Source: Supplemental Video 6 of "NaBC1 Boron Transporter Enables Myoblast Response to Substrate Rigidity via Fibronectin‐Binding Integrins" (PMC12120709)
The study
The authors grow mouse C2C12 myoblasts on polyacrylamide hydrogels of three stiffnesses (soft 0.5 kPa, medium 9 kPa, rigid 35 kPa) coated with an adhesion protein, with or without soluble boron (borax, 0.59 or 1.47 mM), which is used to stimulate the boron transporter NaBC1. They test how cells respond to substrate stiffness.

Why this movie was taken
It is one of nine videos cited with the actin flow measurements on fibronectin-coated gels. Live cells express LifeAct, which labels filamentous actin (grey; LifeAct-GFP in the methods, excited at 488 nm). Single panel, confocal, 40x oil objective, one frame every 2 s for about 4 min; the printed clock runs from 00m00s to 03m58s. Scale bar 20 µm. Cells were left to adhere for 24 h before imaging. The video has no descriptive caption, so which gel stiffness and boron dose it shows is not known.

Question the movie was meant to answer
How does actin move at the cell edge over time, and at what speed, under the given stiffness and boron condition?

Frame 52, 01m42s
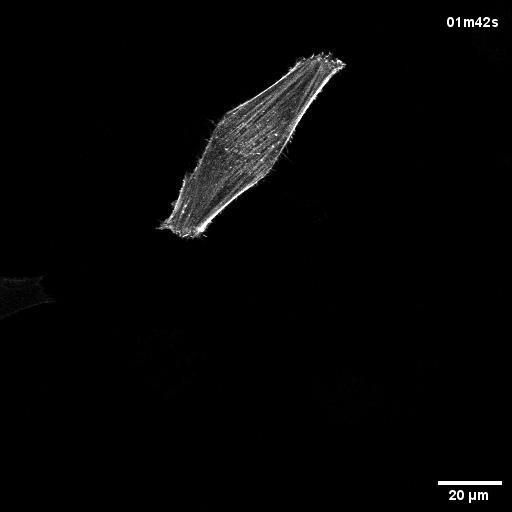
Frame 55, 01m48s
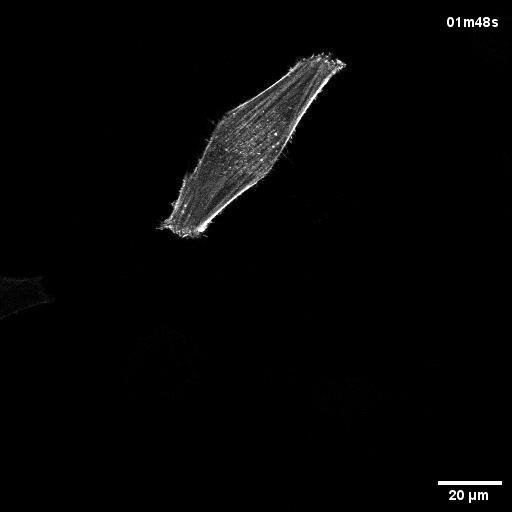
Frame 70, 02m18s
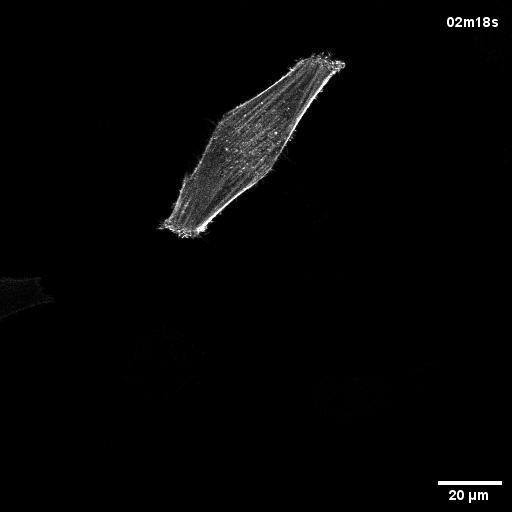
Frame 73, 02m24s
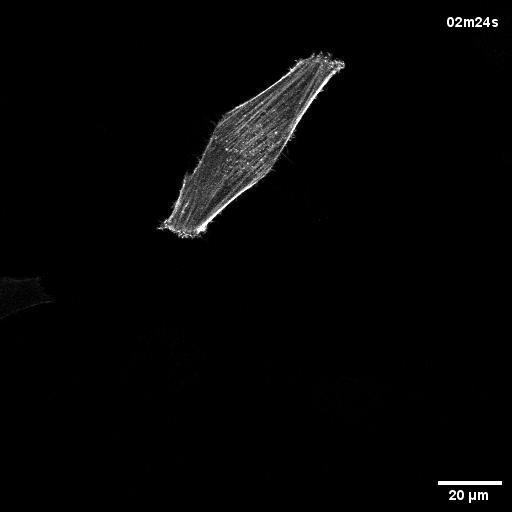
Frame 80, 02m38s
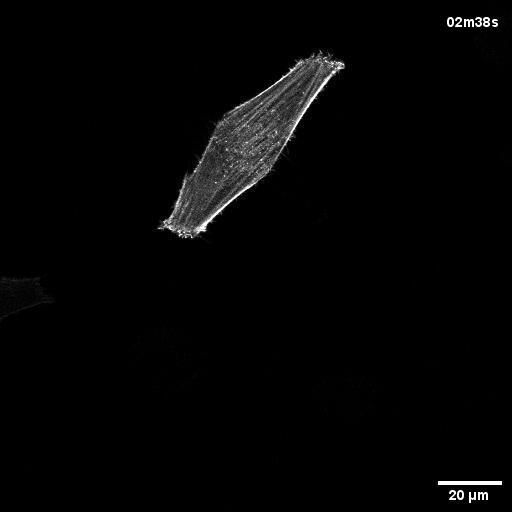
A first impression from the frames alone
An interior actin site fires at least twice, and the second burst more than doubles its actin before compacting. Seen: a bright punctum appears here at about 1m38s, creeps about 0.5 µm, and dims by about a third by 2m38s. A punctum becomes distinct nearby by 2m48s. At 3m14-3m22s actin builds into a curved patch about 1 µm across, compacts into a round spot by 3m32s, then loses about half its signal by 3m50s. On the contact sheets the late patch lies within roughly 1 µm of where the first punctum sat. My running notes treated these as separate events. Both bursts stay bright while the stress fibres soften, so focus alone explains them poorly. Inference: this may be one long-lived site that repeatedly nucleates actin, such as a clathrin plaque, a stalled endocytic site, a podosome-like core or a dorsal ruffle, rather than unrelated puncta. The curved-then-compact sequence would suit a cup closing on a vesicle.

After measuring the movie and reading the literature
An actin spot drifts, fades, flares and returns
In one live muscle-precursor cell, one sub-micrometre actin spot drifted about 1.2 µm while fading, then flared into a curved streak that ran back to where it began and rounded up again; similar moving or bursting actin structures are already published, and the movie cannot say which kind this is.

This is one event in one cell, out of six movies analysed. The tests that would name the structure (z-stack, membrane or endosome marker, Arp2/3, CK-666) cannot be run on this movie, so cause and mechanism are untested.

What is seen. In Video 6, just inside the flank with the thick actin cable, a bright LifeAct spot appears at 1m38s. It moves about 1.2 µm at 14 nm/s while losing about 45% of its signal. The reader's 'second punctum' at 2m48s is this same spot, dimmed: with a wide search window it stays at least 4 noise units high at all 23 sampled times, with no competing spot, and 0 of 39 other spots in the cell behave that way. From 3m14s it flares, 1.8-fold over the level just before, 2.4-fold over the trough, but only 1.3-fold over the first peak. It stretches to a curved streak up to 1.6 µm long, the old end empties as the new one fills, and it rounds up where the first burst began. It then loses about 28% by 3m50s and 38% by the end, less than the reader's half.

What this does to the interpretation. 'One long-lived structure with two bursts' is supported for this event. 'A fixed site that re-fires' fits poorly, since that place is dark for over 30 s while the spot sits 1.2 µm away. A cup closing on a vesicle is not supported.

What went against my reading. A moving spot fits better than two fixed ones in 12 of 12 frames, but three fixed spots lit in turn fit just as well, so motion and sequential assembly cannot be separated. One of six peer spots also brightens during the second burst. Fibres are slightly softer in the trough. Five other movies gave no second example, but pasted copies were found only half to two-thirds of the time in three of them and never in Video 9.

The reading I favour, at about even odds, is a mobile or spreading cortical actin patch, a node or actin on a small compartment. A dorsal spike swaying through the section remains the main rival.

The paper reports only edge flow speeds; every main figure with actin flow (2, 6, 7, 8) was viewed and none shows interior spots. Nearest is the work on cortical actin nodes that elongate, shrink and move (PMC5708734); recurrent bursts on cortical compartments and moving ventral spots are also known. What remains new is a single out-and-back path with two peaks.

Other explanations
1) Dorsal filopodium or microvillus swaying through the optical section (about 20%). For: spikes on the nearby flank; a tilted spike gives spot, streak and apparent motion without assembly; focal height unknown. Against: compact for over 2 min, and the old pole empties as the new fills. Only a z-stack can settle it.
2) Small ventral F-actin wave or moving spot (about 15%). For: fibronectin; 1.61 +- 1.06 µm/min there against 0.9 then 3-4 µm/min here; the sequential-assembly fit is as good as motion. Against: that paper requires area above 1.5 µm2, ours peaks at about 1.4 µm2.
3) Podosome, clathrin plaque or stalled pit re-firing at one fixed place (about 8%). Against: that place is dark in frames 84-100 while the spot sits 1.2 µm away; actin-positive pits move slowly and mostly finish within 30 s of Arp2/3 recruitment.
4) A new punctum that arose beside the old one (about 4%). Against: spot never lost, 0 of 39 null tracks match; about 0.05 bright spots expected within 3 px by chance over the whole movie.
5) Focus, drift or display alone (about 3%). For: slightly softer trough, and 1 of 6 peer spots, at (139, 221), also brightens over the second burst (4.1 to 5.4 noise units). Against: the other 5 of 6 change little or stay low, and focus does not produce the shift.
A closing macropinocytic cup is not supported: no closed ring, and the concave side never brightens.

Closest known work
Nearest: PMC5708734 (passages opened): LifeAct cortical actin nodes elongate, shrink, split, merge and move along the cortical mesh, dependent on Arp2/3. Same: mobile patch that elongates and shrinks. Differs: NRK/HeLa, smaller, shorter times. Left as new: one out-and-back path with two peaks, in a C2C12 myoblast, seen once; I did not find it in the passages read.
PMC5483015 (passages opened): recurrent actin bursts on cortical endosomal compartments. Differs: polarised epithelium, restricted lateral mobility.
PMC3206032 (passages opened): ventral moving F-actin spots and waves on fibronectin, similar speed. Differs: larger, with integrins.
PMC9217951 (passages opened): one-sided actin at stalled clathrin sites; 150 nm offset, mostly 30 s or less to scission.
PMC5511353 (opened, search words met only references; abstract): clathrin plaques regulated by N-WASP/Arp2/3 actin.
PMC3098849 (opened, no match; abstract only): actin-driven endosome motility.
PMC11634477 (not opened, abstract): invadosomes in C2C12 fusion.
A last search for reversing actin patches returned no closer title.

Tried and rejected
Drift (none). Focus: sharpness and peers. My earlier statement that no peer rises with the second burst was wrong: 1 of 6 does; some peers also brighten in frames 51-60. An apparent off/on peer at (152, 276) was set aside because the flank cable enters its window (inference). Fixed-ROI sums of radius 6 px were too noisy. In single frames the trough (750) is below the 90th percentile of random body maxima (856) and the high-threshold detector lost the spot in frames 81-93; 5-frame means resolve it. Motion against three sequential fixed spots: not separable. Dark lumen or closed ring: none resolved.

